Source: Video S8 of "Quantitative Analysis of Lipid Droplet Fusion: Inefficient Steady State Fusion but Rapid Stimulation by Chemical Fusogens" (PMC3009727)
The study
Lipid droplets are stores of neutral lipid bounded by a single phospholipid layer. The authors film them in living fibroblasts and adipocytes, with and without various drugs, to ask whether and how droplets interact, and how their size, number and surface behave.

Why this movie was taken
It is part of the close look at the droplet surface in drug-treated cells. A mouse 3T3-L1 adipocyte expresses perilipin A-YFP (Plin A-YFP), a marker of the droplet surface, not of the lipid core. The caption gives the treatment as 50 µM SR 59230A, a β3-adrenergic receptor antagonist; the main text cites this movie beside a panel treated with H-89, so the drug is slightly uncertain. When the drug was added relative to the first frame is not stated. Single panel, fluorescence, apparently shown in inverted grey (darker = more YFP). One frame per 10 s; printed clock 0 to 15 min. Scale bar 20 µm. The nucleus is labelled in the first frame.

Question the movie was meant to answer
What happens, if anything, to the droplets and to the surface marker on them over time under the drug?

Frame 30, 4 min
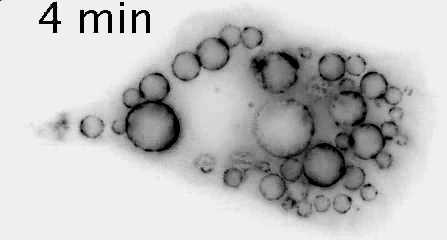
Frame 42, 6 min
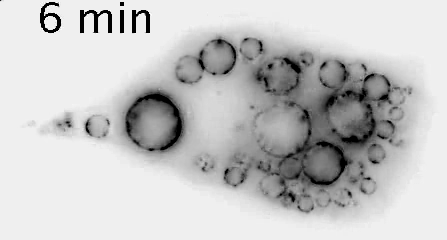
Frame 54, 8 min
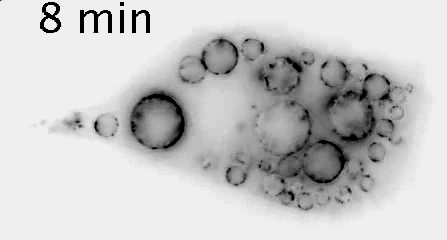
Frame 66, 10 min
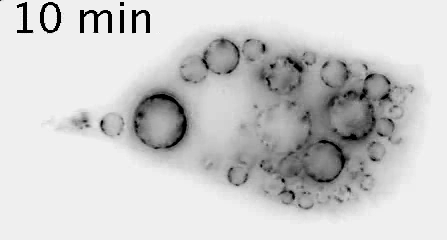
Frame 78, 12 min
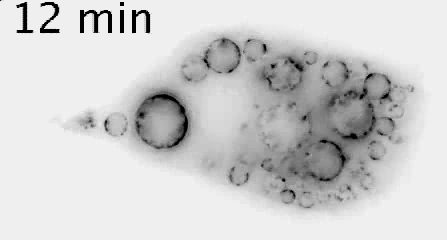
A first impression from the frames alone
Each fusion leaves the incoming partner's coat as a localised crescent, as if the smaller droplet empties and its coat collapses in place. Seen: at frame 27 the 8 µm neighbour has only a thin, beaded rim. At frame 30 the product carries a thick Plin A-YFP crescent on the side where that neighbour sat. After two more neighbours merge (frames 33-35), the dense arc extends over the side where they had attached, and it stays there to frame 95. Established: joining two spheres lowers total surface, and the smaller droplet has the higher internal pressure. Inference: the surface loss may be concentrated on the smaller partner, whose oil flows into the larger one while its coat crumples into a dense cap, rather than the two coats blending. The coat would then record the order and direction of mergers. The notes mention slow mixing but not this one-sided loss of area.

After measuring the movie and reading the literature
Merging fat droplets keep a one-sided coat patch
In some mergers of unequal fat droplets in drug-treated fat cells, the surface-protein signal ends up as a dense cap on the side where the smaller droplet sat, and in the clearest case the cap stays for minutes instead of spreading evenly.

Perilipin A-YFP marks the droplet surface. When two oil spheres join, volume is kept and surface must be lost. Where is it lost?

The claim that each fusion leaves a lasting crescent fails. Sixteen automatically found pairs, some mis-detected, show no direction (8 of 16). Of seven later pairs, six lean to the partner side at each threshold, but only two exceed the change seen in non-fusing droplets at both thresholds, and one goes the wrong way at one threshold. A multiple fusion gave an almost all-round dark rim.

The named event is nevertheless real. At frames 28-29 an 8 µm droplet merges into a 10 µm one, with radii as volume conservation predicts. Partner-side rim signal rises from about 630-710 to 920-1080 per 30-degree bin; the far side does not gain. The change is larger than any null sample. A second arc follows at frame 34 where the next neighbours sat, and the one-sided rim lasts to frame 95 while the image dims.

For this event, even mixing predicts about 683 everywhere, and equal shrinkage of both coats a lighter partner side. About 1000 and 604 were seen. Squeezing the smaller coat alone predicts a 1.7-2.0-fold rise; about 2.3 was seen, with clipping and one widefield plane.

Video S7 gives one repeat, at frames 42-44, although part of its contact was dark before fusion, and another S7 cap thinned sharply in one frame. Two other movies could not be judged. 

The source paper already has most of this. Its text reports dense perilipin structures fixed at fusion sites for over 30 minutes and suggests flaps of excess membrane. Its Fig. 3c, opened late, is the best picture of the proposed process: the smaller droplet shrinks to a dark dome, then a cap, within 30 s, on a larger droplet that looks unchanged. Figs 4a and 4d agree. None of the legends says whose coat is lost.

Seen: one-sided caps in some unequal fusions. Inferred: the cap is the smaller partner's coat, compressed or folded. Untested: coat identity, mixing, oil flow and cause, which need two-colour coats and fast z-stacks. A Plin4 coat can be immobile, but the perilipin 1 helix is more mobile, so a rigid coat should not be assumed. What is left as new is the size-dependent wording and one measured case.

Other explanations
1) Contact patches already dark before fusion become the cap: about 15% as main cause, probably contributes widely. For: dark contacts in the larger parent before fusion; S7 contact 10 px thick at frame 41. Against: in the named event signal at 30-60 deg rose about 1.5-fold in one frame; in Fig. 3c the whole smaller droplet darkens as it shrinks.
2) A flap or fold of excess membrane at the fusion site, the authors' proposal: compatible with the best reading; these images cannot tell a fold from a compressed monolayer.
3) Out-of-focus material, tilt or a flattened third droplet: about 10%. For: single widefield plane, stacked droplets. Against: spherical product of the expected radius, cap stable for minutes. Not excluded without z-stacks.
4) New perilipin recruited after fusion: about 5%. Against: appears within 10 s; ring signal x radius of parents predicts about 110,000 and product gives 115,000 (inference from a check, clipped).
5) Chance rim rearrangement: adequate for 5 of the 7 checked pairs on the two-threshold criterion; not for frames 28-29, which exceed every null sample.
6) Display saturation: cannot create one-sidedness, but limits all amounts.

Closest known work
PMC3009727 (source, opened): nearest. Same patches at the fusion site, same persistence, same excess-surface idea, and Fig. 3c pictures the collapse; it does not put into words that the smaller droplet's coat bears the loss. That statement and its measurement are all that is left as new. 
PMC8064757 (passages read): Plin4 helix coat immobile on oil, no recovery in 5 min; Plin1 helix at least ten times more mobile in yeast membranes, which cuts against assuming a rigid perilipin A coat. 
PMC5678101 (passages read): stable micrometre PLIN1 domains in human adipocytes; no fusion cap in passages read. 
PMC9989828 (abstract opening only): lipid flux from smaller to larger droplet at Cidec contacts, a transfer rather than coalescence. 
PMC6005886 (abstract opening only): fusion of particle-coated oil drops, a physical analogue.

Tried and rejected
'Each fusion': rejected by the counts (8 of 16; 2 of 7 above the null at both thresholds). The 16-pair set contains wrong detections, so it is a weak test, but it is reported. 
Invariable persistence: rejected; in S7 a cap formed at frames 35-36 on the smaller droplet (3.3 to 9.4 px) and fell from 8.0 to 3.5 px at frames 41-42 as that droplet grew. 
First S7 profile with a fixed radial band gave spurious near-zero values because the product was not circular; replaced by a ray search. My earlier wording that the S7 'right rim' was unchanged was too wide: it holds for the upper right (280-320 deg); the right pole carried its own patch before and after. 
Video S6 too noisy; S5 too small. Videos S1-S4 not opened: their captions give no surface marker.

